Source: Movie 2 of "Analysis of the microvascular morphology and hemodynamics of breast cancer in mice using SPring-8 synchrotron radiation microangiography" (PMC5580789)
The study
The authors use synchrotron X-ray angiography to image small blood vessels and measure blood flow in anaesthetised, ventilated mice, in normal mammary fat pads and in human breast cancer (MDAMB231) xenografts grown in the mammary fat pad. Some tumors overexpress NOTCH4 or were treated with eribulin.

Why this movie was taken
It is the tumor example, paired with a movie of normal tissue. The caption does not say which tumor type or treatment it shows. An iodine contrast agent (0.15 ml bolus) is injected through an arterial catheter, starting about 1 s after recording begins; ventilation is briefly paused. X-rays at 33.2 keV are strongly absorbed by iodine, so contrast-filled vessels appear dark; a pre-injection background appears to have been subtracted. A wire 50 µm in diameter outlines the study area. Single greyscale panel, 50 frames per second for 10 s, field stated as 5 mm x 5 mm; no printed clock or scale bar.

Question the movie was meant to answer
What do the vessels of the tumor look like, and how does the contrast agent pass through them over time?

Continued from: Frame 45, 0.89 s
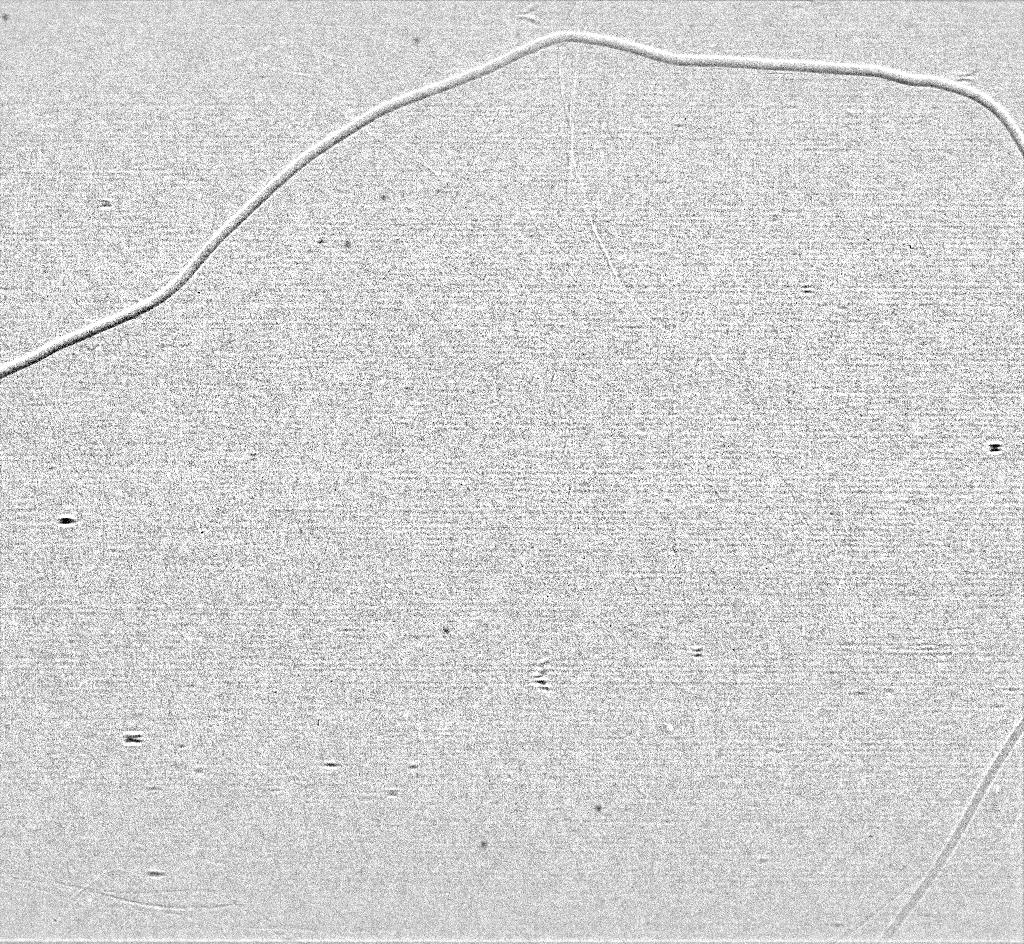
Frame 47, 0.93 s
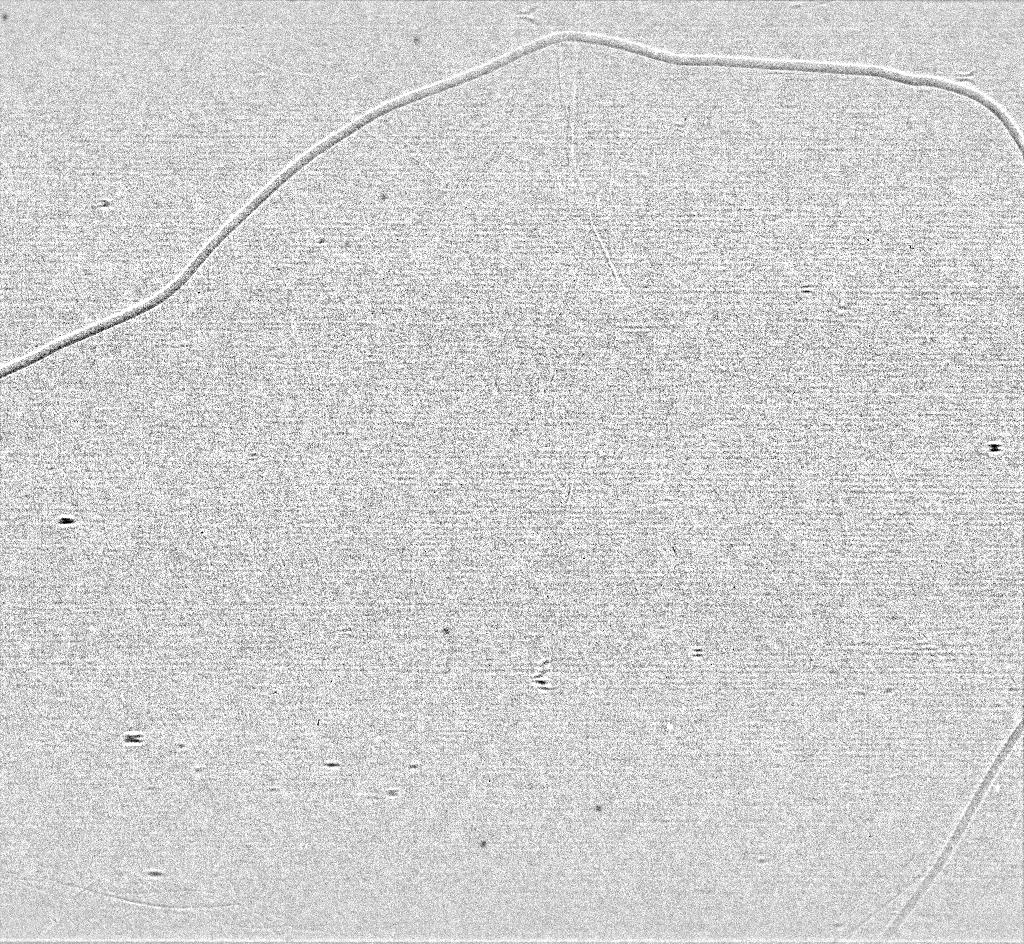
The tumor tissue is relaxing out of its displaced phase, and its blood still shows no iodine. The wire's bright outer rim and dark inner edge weaken steadily from 0.89 to 0.93 s, though its left stretch keeps a clear dark edge. Meanwhile the slanted line beneath it regains a dark side. This return after the 0.85 s peak repeats the fall that followed 0.64 s, so it fits the 0.2 s cycle and a probable arterial pulse, with the tissue recoiling between beats.

Two tiny dark streaks in the middle of the outlined area become slightly clearer at 0.91 and 0.93 s. They neither lengthen nor join a branching path, and the bolus is not due until about 1 s, after which it must still travel from the catheter. They are more likely small fixed structures exposed by the motion, or noise, than vessels filling. Arterial supply and transit remain untested.

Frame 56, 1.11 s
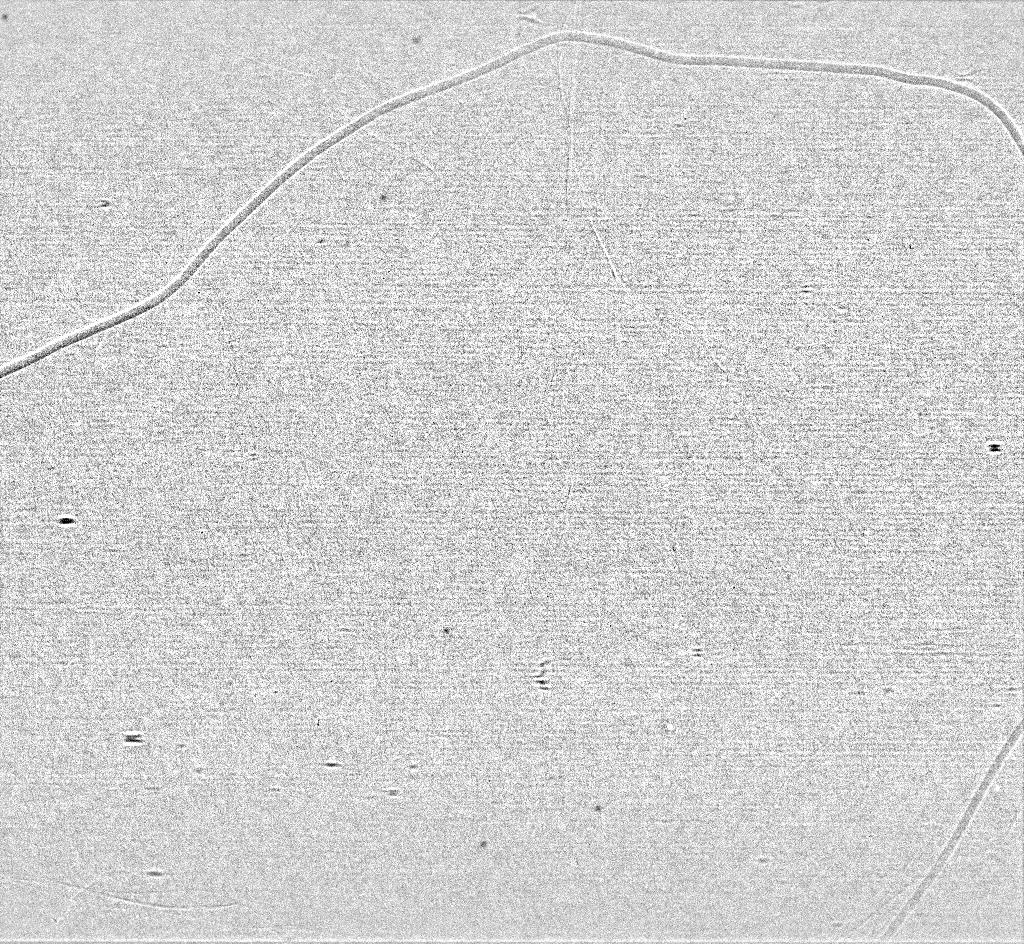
The bolus should now be entering the arterial catheter, but the tumor's vessels show no convincing iodine yet. That is expected: the contrast must first travel from the catheter through the feeding arteries, and only about 0.1 s has passed since the nominal injection time. A very faint slanting trace in the right-central tumor at 1.11 s is no stronger than the noise and does not branch, so I would not call it a vessel unless it deepens.

The tissue completes another swing. The wire is fairly even at 0.97 to 0.99 s, becomes strongly one-sided at 1.05 s, most clearly on its left stretch, and relaxes by 1.11 s. This peak falls about 0.2 s after the one at 0.85 s, again fitting a probable arterial pulse near 300 beats per minute, with no obvious disturbance from the injection so far. The two tiny central streaks fade and return without growing, which further weakens any reading of them as filling vessels.

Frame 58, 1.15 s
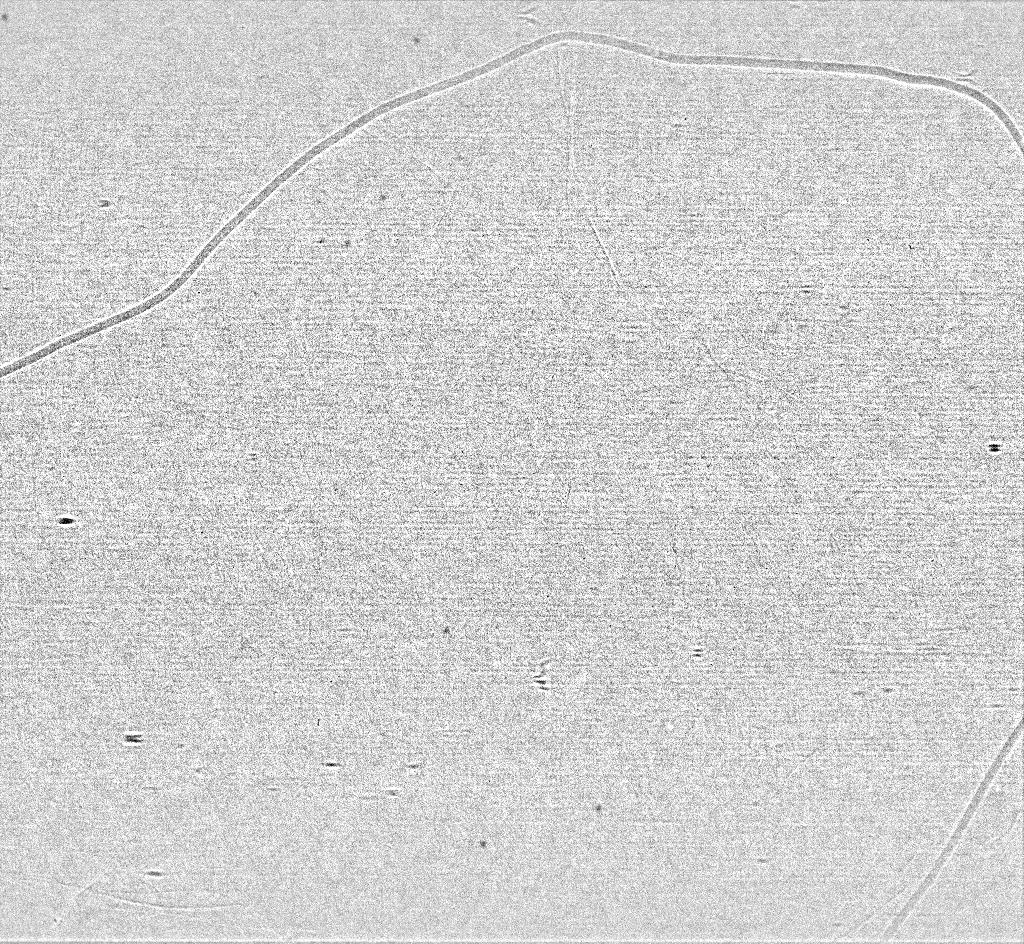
The tumor tissue finishes recoiling from its last displacement, and its vessels still show no definite iodine about 0.15 s after the nominal injection time. The wire loses its remaining one-sided shading between 1.11 and 1.15 s and ends as an even band with faint bright rims on both sides. This comes about 0.1 s after the 1.05 s peak, half of the 0.2 s cycle, as expected if an arterial pulse is nudging the tissue.

A thin, slightly curved dark trace is clearer at 1.15 s in the right-central tumor, close to the faint one I set aside at 1.11 s. It could be the first iodine in a small artery, but it lies near the continuation of the slanted bright line and sharpens just as the tissue returns, so a displaced hair or fold is at least as likely. If it is a vessel, it should stay dark through the next pulse, around 1.25 s, then deepen and branch.

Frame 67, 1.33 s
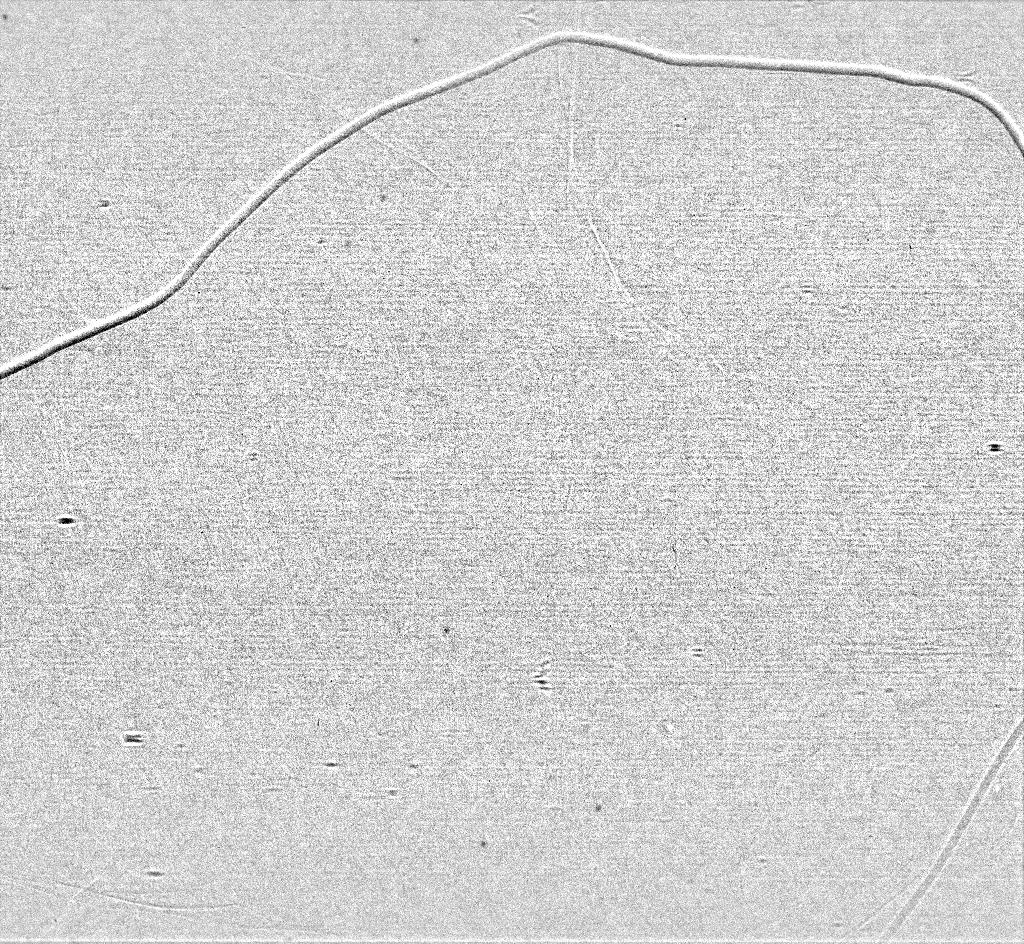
The first trace of iodine is probably reaching the tumor's feeding artery by the end of this interval, about 0.3 s after the nominal injection. From about 1.29 s a barely darker path rises just above the noise at the left margin of the outlined area and persists to 1.33 s, too faint to show branches or a direction. No vessel within the central tumor stands out, so perfusion remains untested.

The tissue movement has departed from its earlier rhythm. The wire stays nearly even until 1.17 s, becomes clearly one-sided by 1.25 s and is more strongly edged at 1.33 s, when the 0.2 s cycle predicted recoil from a peak near 1.25 s. A longer displacement just after injection could reflect the bolus itself: 0.15 ml is roughly a tenth of a mouse's blood volume, so it might briefly raise arterial pressure, stretch vessels or disturb the heartbeat. The ventilation pause or body movement could also shift the tissue, and one altered cycle cannot separate these.

The right-central dark trace fails the test I set at 1.15 s. It fades as displacement grows, and the slanted line's faint bright extension now runs toward its position, making a hair or fold much likelier than an artery.

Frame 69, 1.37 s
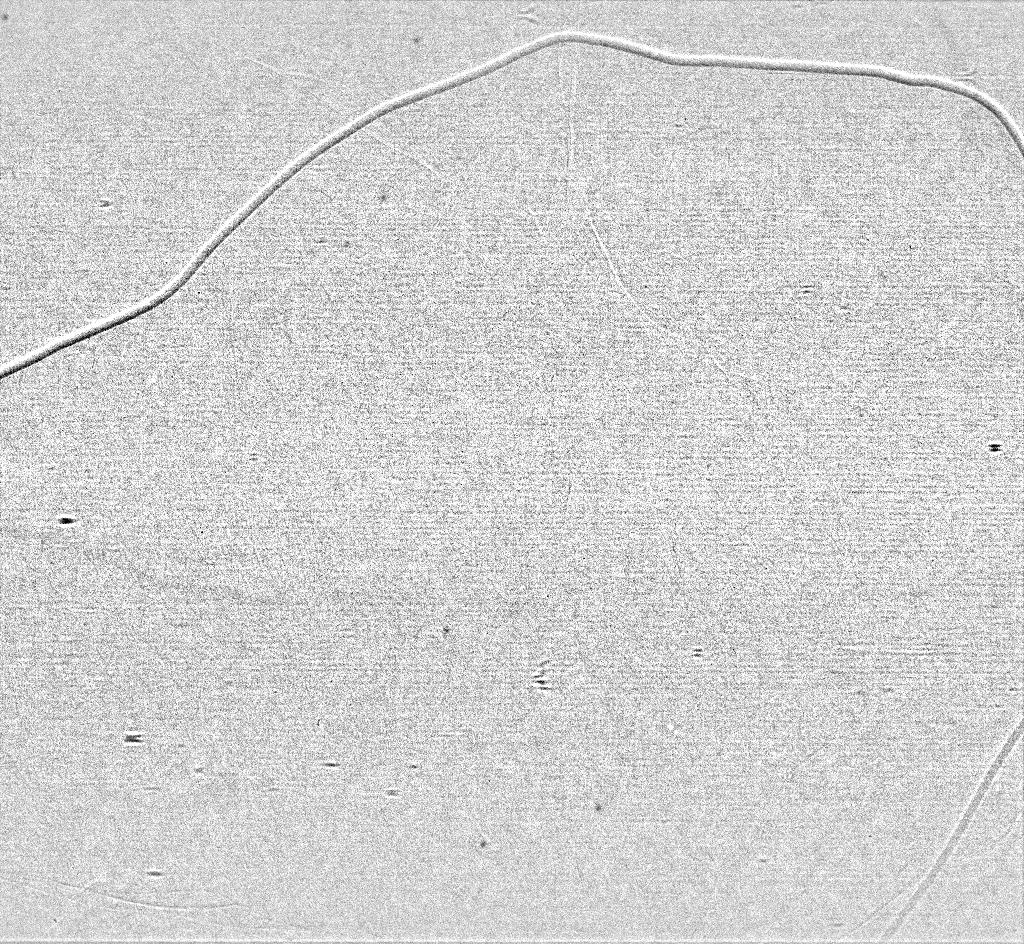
Iodine is now reaching the larger vessels around and within the outlined tumor, about 0.37 s after the nominal injection. By 1.37 s two faint, soft-edged dark bands appear: one runs just outside the upper-right wire, and the other obliquely inward across the left-central tumor, along the path that gave only a trace at 1.33 s. The inner one is about as wide as the 50 µm wire, and both lack the paired bright and dark edges of the displaced hairs or folds, so a dilute bolus front in feeding arteries is a good explanation. Arteries should fill first because the contrast enters on the arterial side, but neither band yet shows a branch or a flow direction. They must deepen in coming frames to be confirmed.

The tissue remains displaced, with only slight easing of the wire's one-sided shading since 1.33 s. The slanted line stays bright, so it still behaves as a fold or hair. Small-vessel perfusion remains untested.

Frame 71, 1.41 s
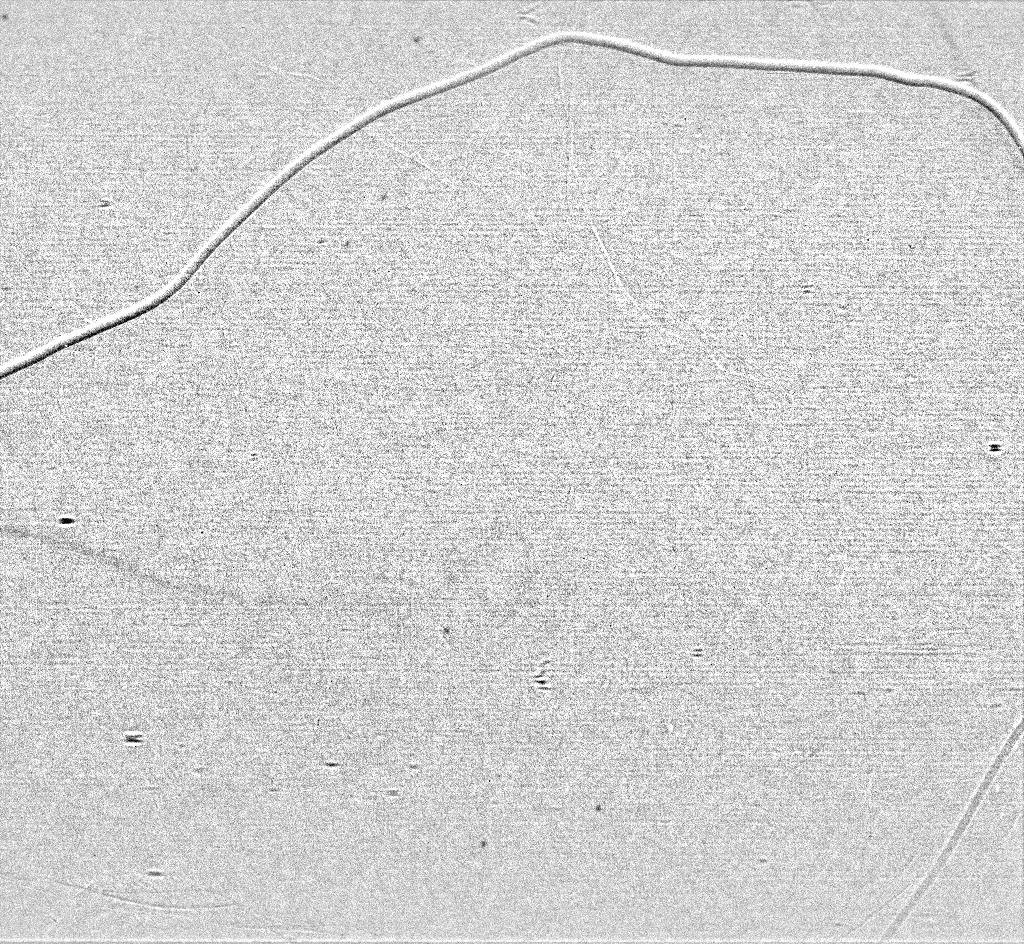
Iodine is now entering the tumor through a feeding artery, about 0.4 s after the nominal injection. The band that crosses the left wire-free margin into the left-central tumor darkens steadily from 1.37 to 1.41 s, and a fainter continuation now reaches toward the tumor's center. It stays dark while the wire's one-sided shading strengthens again, so tissue motion does not explain it. The outer part is darkest and the inner part faintest, which suggests blood carrying the bolus inward, though the faint leading end is too noisy for a reliable speed. The vessel is about 50 µm wide, the size of a small feeding artery.

Weak curved darkening at its inner end, in the central tumor, may be the first filling of winding branches, but it is barely above the noise. The vessel outside the upper-right wire also persists, probably a second artery. No capillary or venous filling is visible.

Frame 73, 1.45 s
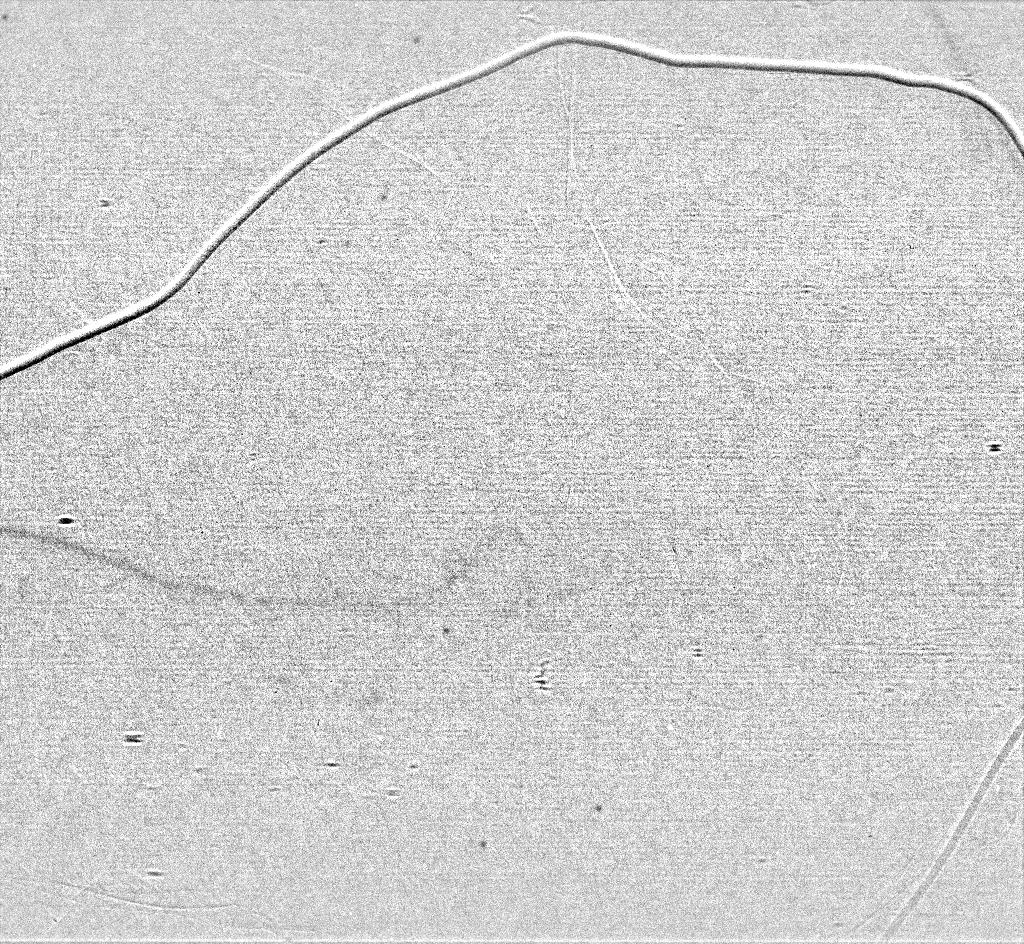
The feeding artery now carries iodine deep into the central tumor, about 0.45 s after the nominal injection. Between 1.41 and 1.45 s its whole inward course darkens and becomes continuous, then bends sharply toward the upper wire and seems to turn back on itself. The weak central darkening I hesitated over at 1.41 s lies on this bend, so it was probably real filling. Such a bend suits a tortuous tumor artery, but a normal artery looping through the depth of the projection could look similar. Because the faint inner segment was already partly visible, the darkening mixes advance of the bolus with rising iodine concentration and gives no clean velocity.

The second vessel, outside the upper-right wire, also appears to continue faintly inside it, suggesting another supply route. Fainter patches below the first artery remain unproven.

The tissue is still strongly displaced, and the bright folds lengthen with it. No capillary blush or draining vein is visible.

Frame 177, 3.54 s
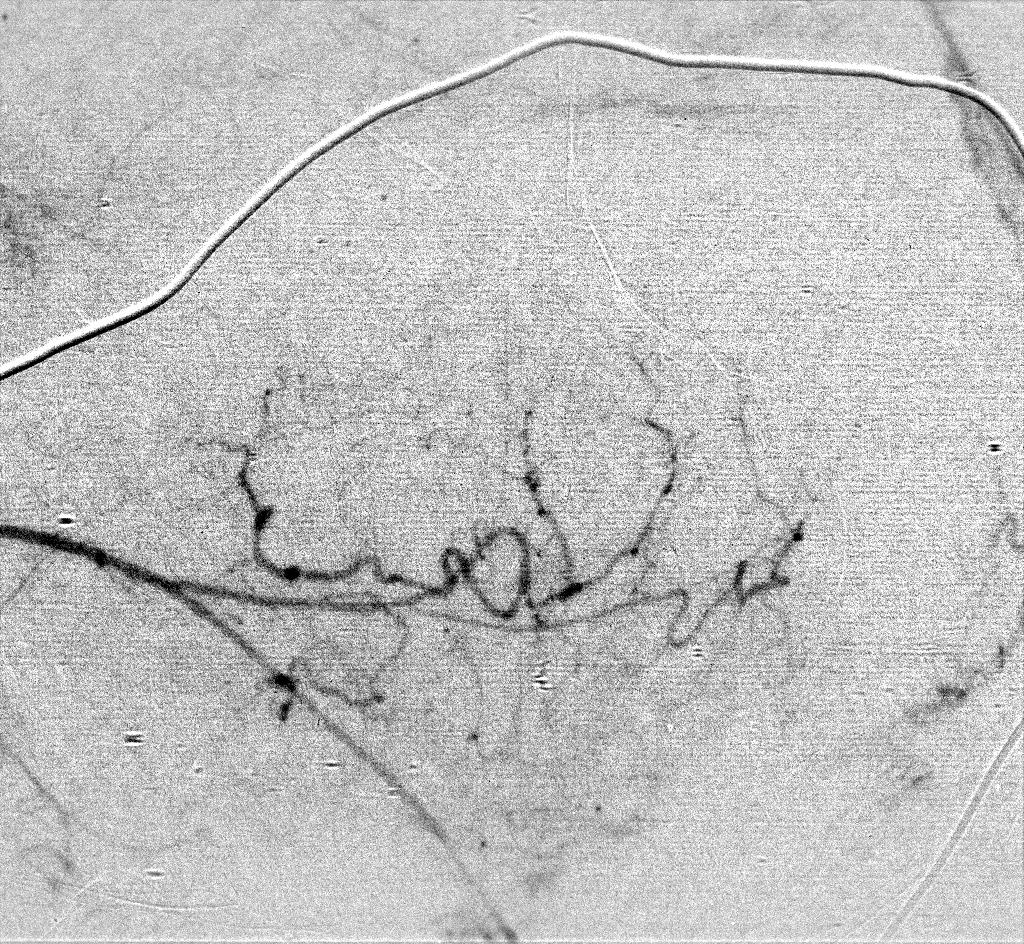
The bolus has filled a branching arterial tree, revealing very uneven perfusion in the tumor. The main branches were laid out by about 2.0 s, barely 0.7 s after iodine reached the margin, and have mostly deepened since. The feeding artery forks into a fairly straight, smooth branch that runs obliquely past the lesion, probably a host artery, and a branch that enters a tight coil in the tumor's center. The coil filled almost with the artery, whereas the winding, irregular branches that fan out beyond it followed 0.1 to 0.6 s later. The dark knots along them could be dilations, or bends seen end-on. The patches below the artery that I called unproven at 1.45 s now lie on vessels, so they were probably real filling. The upper-right vessel also filled in step with the feeding artery, so it is probably arterial.

Faint haze below the artery suggests small-vessel filling, though early leakage could look similar. The upper tumor stays nearly empty, so it may be poorly perfused, necrotic or fed by vessels too fine to resolve. From 3.24 to 3.54 s the tree barely changes: contrast arrives about as fast as it leaves.

Slower, larger outward swings of the tissue began near 2.1 and 3.0 s, with 0.2 s nudges continuing between them. Returning breathing effort would explain them.

